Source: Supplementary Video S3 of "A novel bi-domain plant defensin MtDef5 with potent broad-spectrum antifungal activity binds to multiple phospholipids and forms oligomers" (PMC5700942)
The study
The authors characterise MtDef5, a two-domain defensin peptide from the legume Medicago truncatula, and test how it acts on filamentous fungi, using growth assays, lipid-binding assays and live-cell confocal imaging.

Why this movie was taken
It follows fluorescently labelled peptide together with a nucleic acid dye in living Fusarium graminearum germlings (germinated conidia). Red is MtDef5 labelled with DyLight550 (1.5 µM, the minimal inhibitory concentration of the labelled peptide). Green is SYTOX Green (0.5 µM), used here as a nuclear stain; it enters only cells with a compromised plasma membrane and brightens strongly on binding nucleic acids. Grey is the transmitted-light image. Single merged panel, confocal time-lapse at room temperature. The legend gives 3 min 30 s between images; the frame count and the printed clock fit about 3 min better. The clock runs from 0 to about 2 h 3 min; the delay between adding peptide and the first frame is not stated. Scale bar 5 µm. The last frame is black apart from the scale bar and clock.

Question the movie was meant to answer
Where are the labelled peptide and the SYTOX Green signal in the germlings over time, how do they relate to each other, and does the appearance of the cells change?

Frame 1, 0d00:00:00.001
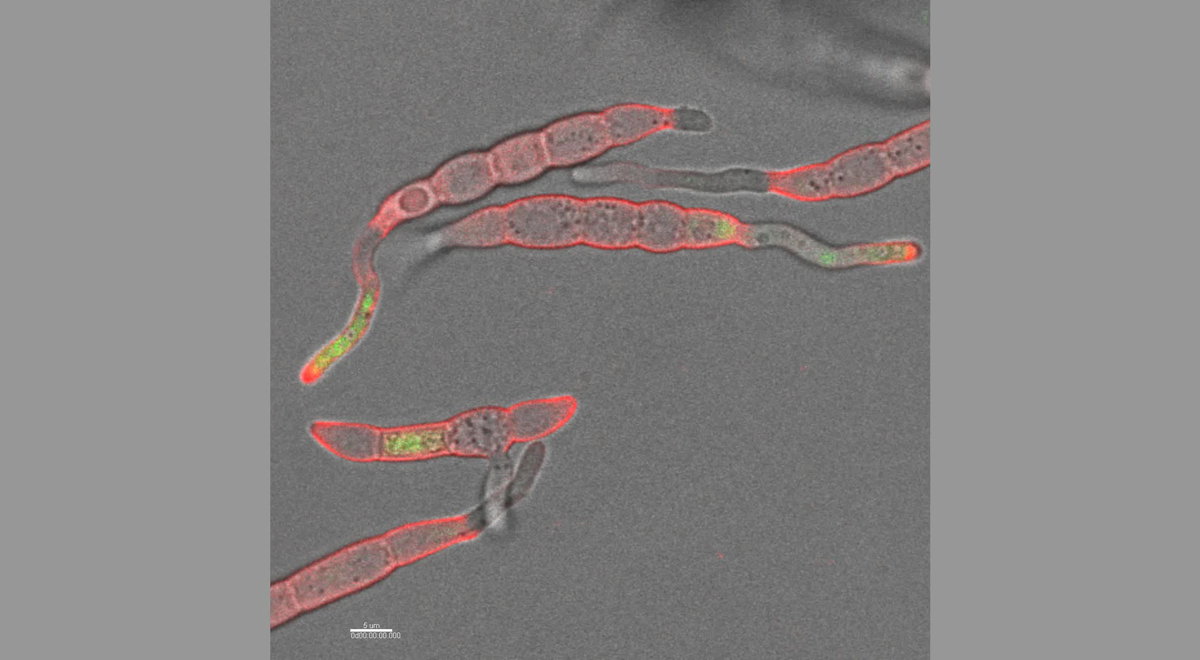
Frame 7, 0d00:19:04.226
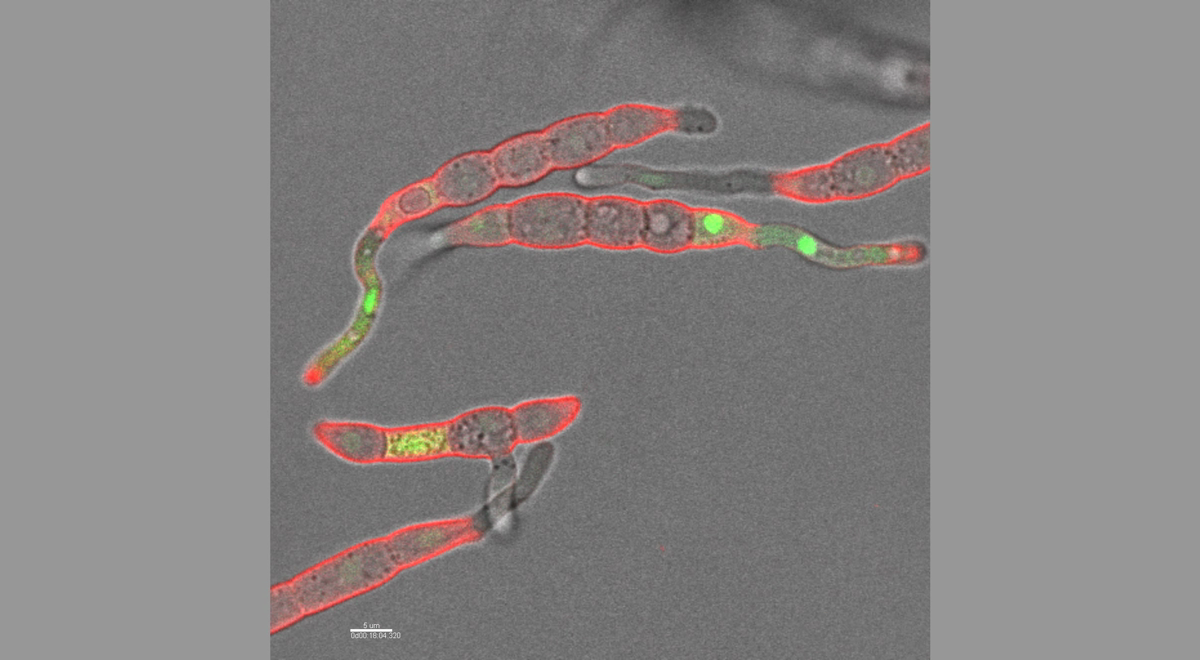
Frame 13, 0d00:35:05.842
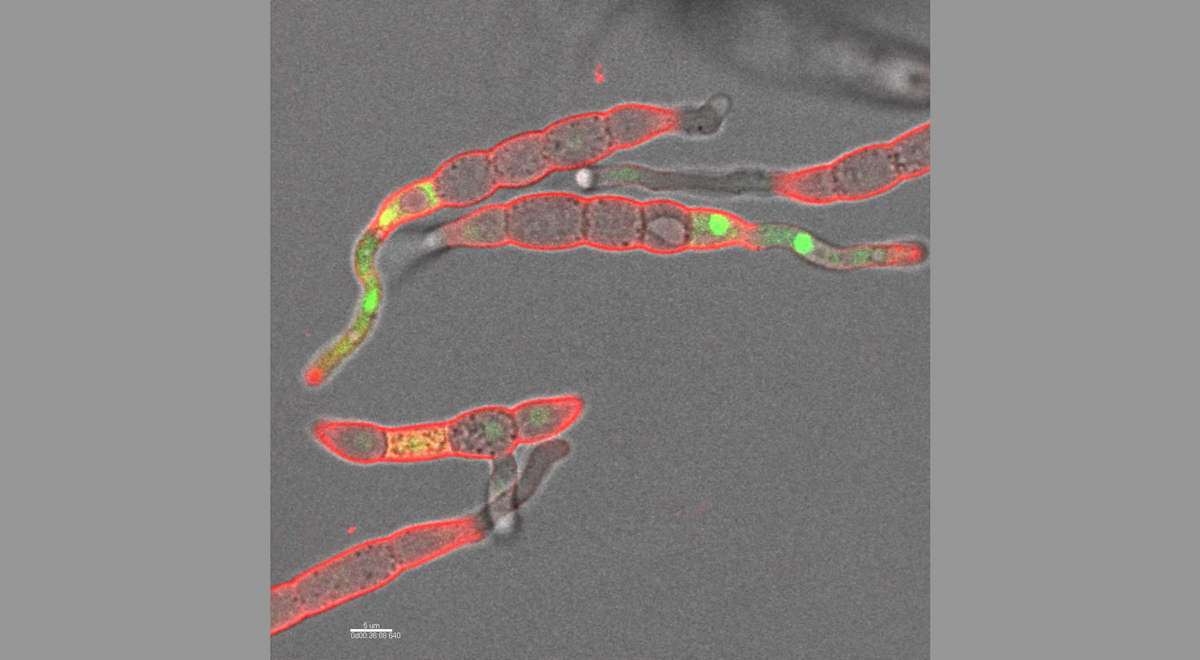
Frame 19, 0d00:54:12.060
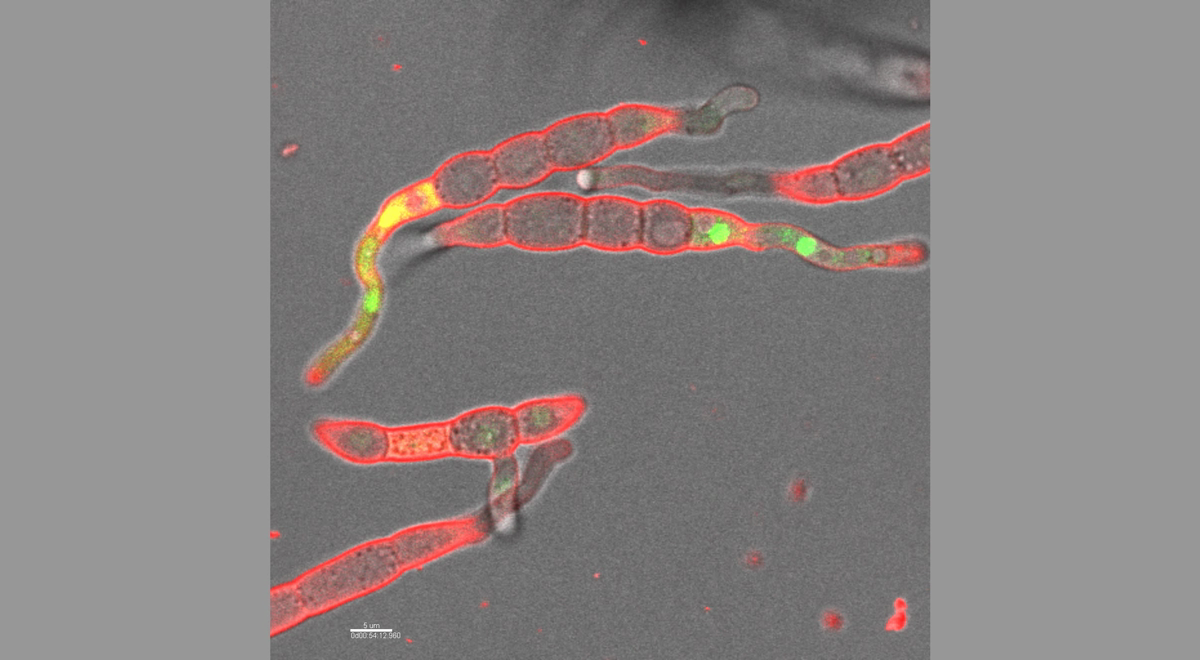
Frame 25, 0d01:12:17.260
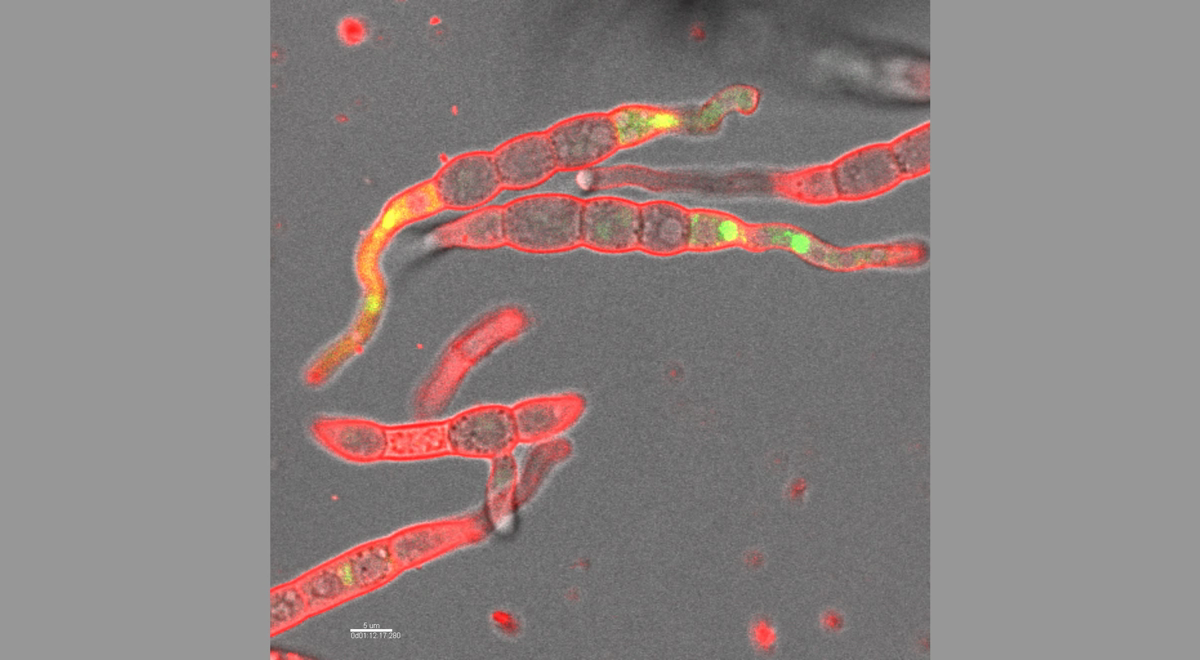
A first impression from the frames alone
Early dye entry is separated by over an hour from abrupt bulk peptide entry. Seen: SYTOX Green marks compact, probably nuclear, bodies in this cell and tube from about frame 2, while MtDef5 inside rises slowly and internal structure persists. Between frames 34 and 36, both signals fill cell and tube. Frame 35 is not on the sheets. Established: SYTOX needs only a compromised membrane, and the peptide is much larger than the dye. Inference: a small or partly controlled lesion comes first, and a second, larger failure follows. Dye positivity would then not mean death. A single slowly worsening lesion is the main alternative.

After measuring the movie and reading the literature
Stained fungal cell holds together, then collapses
In this movie one Fusarium germ-tube-bearing cell took up a 'dead cell' dye within minutes of the first frame, yet kept its outline and internal layout for over 90 minutes, until a vacuole-like body swelled and vanished, the cell shortened slightly, and the antifungal peptide and dye spread through it.

This rests on one cell, and the tests of cause (vacuole marker, turgor or potential readout, viability, raw channels) cannot be run on this video. The one test of generality came out against a rule: among 9 other dye-taking boxes in the movie, 2 took dye clearly first, 5 took dye and peptide within two frames of each other, 2 took peptide first, and none had a lag over an hour. S4 is similarly mixed.

In this cell two things happen far apart in time. In the first minutes SYTOX Green, a dye kept out by a sound plasma membrane, lights one compact body in the end cell of the conidium and one in its germ tube. Summed dye signal is near its plateau by about 20 minutes and stays there to frame 34, about 1 h 39 min on the clock. Meanwhile the cell does not look lysed: outline and dye-free round bodies persist. Peptide rises slowly, then stalls from frame 26 to 31. The tube tip is an exception, red from the first frame.

The end takes about four frames. At frame 32 vacuole-like bodies become sharp-edged and press the cytoplasm into slabs. At frame 35, which the first reader could not see, one body fills most of the end cell and the stained body there is gone, with a second now in the tube. At frame 36 the swollen body is gone and both signals fill the end cell. The conidium, already creeping since frame 32, moves about 1.1 µm toward a nearly still distal tube between frames 34 and 36, while the lower and right conidia stay put and focus is steady. Summed red rises 28% and green 64% in the last step, in a partly saturated display. Vacuole rupture with turgor loss fits, but is inferred, and end-cell width did not change.

So the observation holds, with the fill a ramp ending in a jump. The interpretation holds in part: dye entry and bulk filling are separate events here. A second, larger plasma membrane lesion is not shown, and one worsening lesion with a threshold is not excluded.

The paper already states early SYTOX uptake and vacuole burst before lysis, citing this movie; it does not give the per-cell delay. Its supplementary figure shows this field only after the fill. The nearest other work, NaD1 in Candida, proposes two-stage entry over less than a minute. What remains new is one long-lasting case and the mixed order between compartments.

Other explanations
(a) One slowly worsening plasma membrane lesion. For: red rises from about frame 11 and 34% of the rise comes before frame 32; the shift starts by frame 32. Against: red is flat in frames 26-31, then accelerates with the swelling. A threshold response to one lesion is not excluded; about 30%.
(b) Vacuole rupture alone redistributes signal or exposes RNA, with no new entry. For: the body vanishes at frame 36; end-cell width unchanged. Against: summed red rises 28% and green 64% in one frame, and the conidium shifts. A change in what lies in the optical plane could add to this. About 15% as full explanation.
(c) Focus, drift or gain: two neighbouring conidia do not move at frame 36 and focus is stable there. About 2%.
(d) Slow red before frame 32 is out-of-plane wall-bound peptide. Not excluded; if true it widens the separation.
(e) Binding to wall and membrane, not molecular size, delays the peptide. Not excluded; the two peptide-first boxes argue against a simple size filter.

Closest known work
Nearest: PMC5872323 (opened, passages), NaD1 on Candida albicans with propidium iodide: a first influx of NaD1 with a little PI, then after 0.67 min NaD1 across the cytoplasm with organelle breakdown; the authors propose limited entry, then death and large influx. Same: two-stage entry in single cells. Differs: yeast, under a minute, peptide and dye start together, no vacuole swelling step in the passages read.
PMC5700942 (source, opened): early SYTOX uptake, vacuole expansion, burst and lysis are stated; the lag is not.
PMC3549957 (opened, passages), PAF26: labelled peptide in vacuoles that expand, then cytoplasm and death. Differs: peptide is inside the vacuole; no early dye-positive phase in the passages read.
PMC3853197 (MtDef4 in F. graminearum): abstract only.
Left as new: one Fusarium cell with over 90 min between dye entry and bulk fill, and the order varying between compartments of one field.

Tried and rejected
Stage drift, focus change and duplicated frames as causes. Tip-to-septum length from the red tip edge: the tip lies at the panel border, so an interior landmark was used. Red matching on the distal tube: the uniform wall slides along itself, jumps of up to 19 px. A general dye-before-peptide rule: rejected (2 of 9 other boxes dye-first by 8 or more frames, 2 of 9 peptide-first). Peptide in the tube's green body before the rest of the tube: not seen. Searches 21-23, 30, 31, 36, 37 returned no title or abstract reporting the same lag in a filamentous fungus; they cover only the open PMC part.

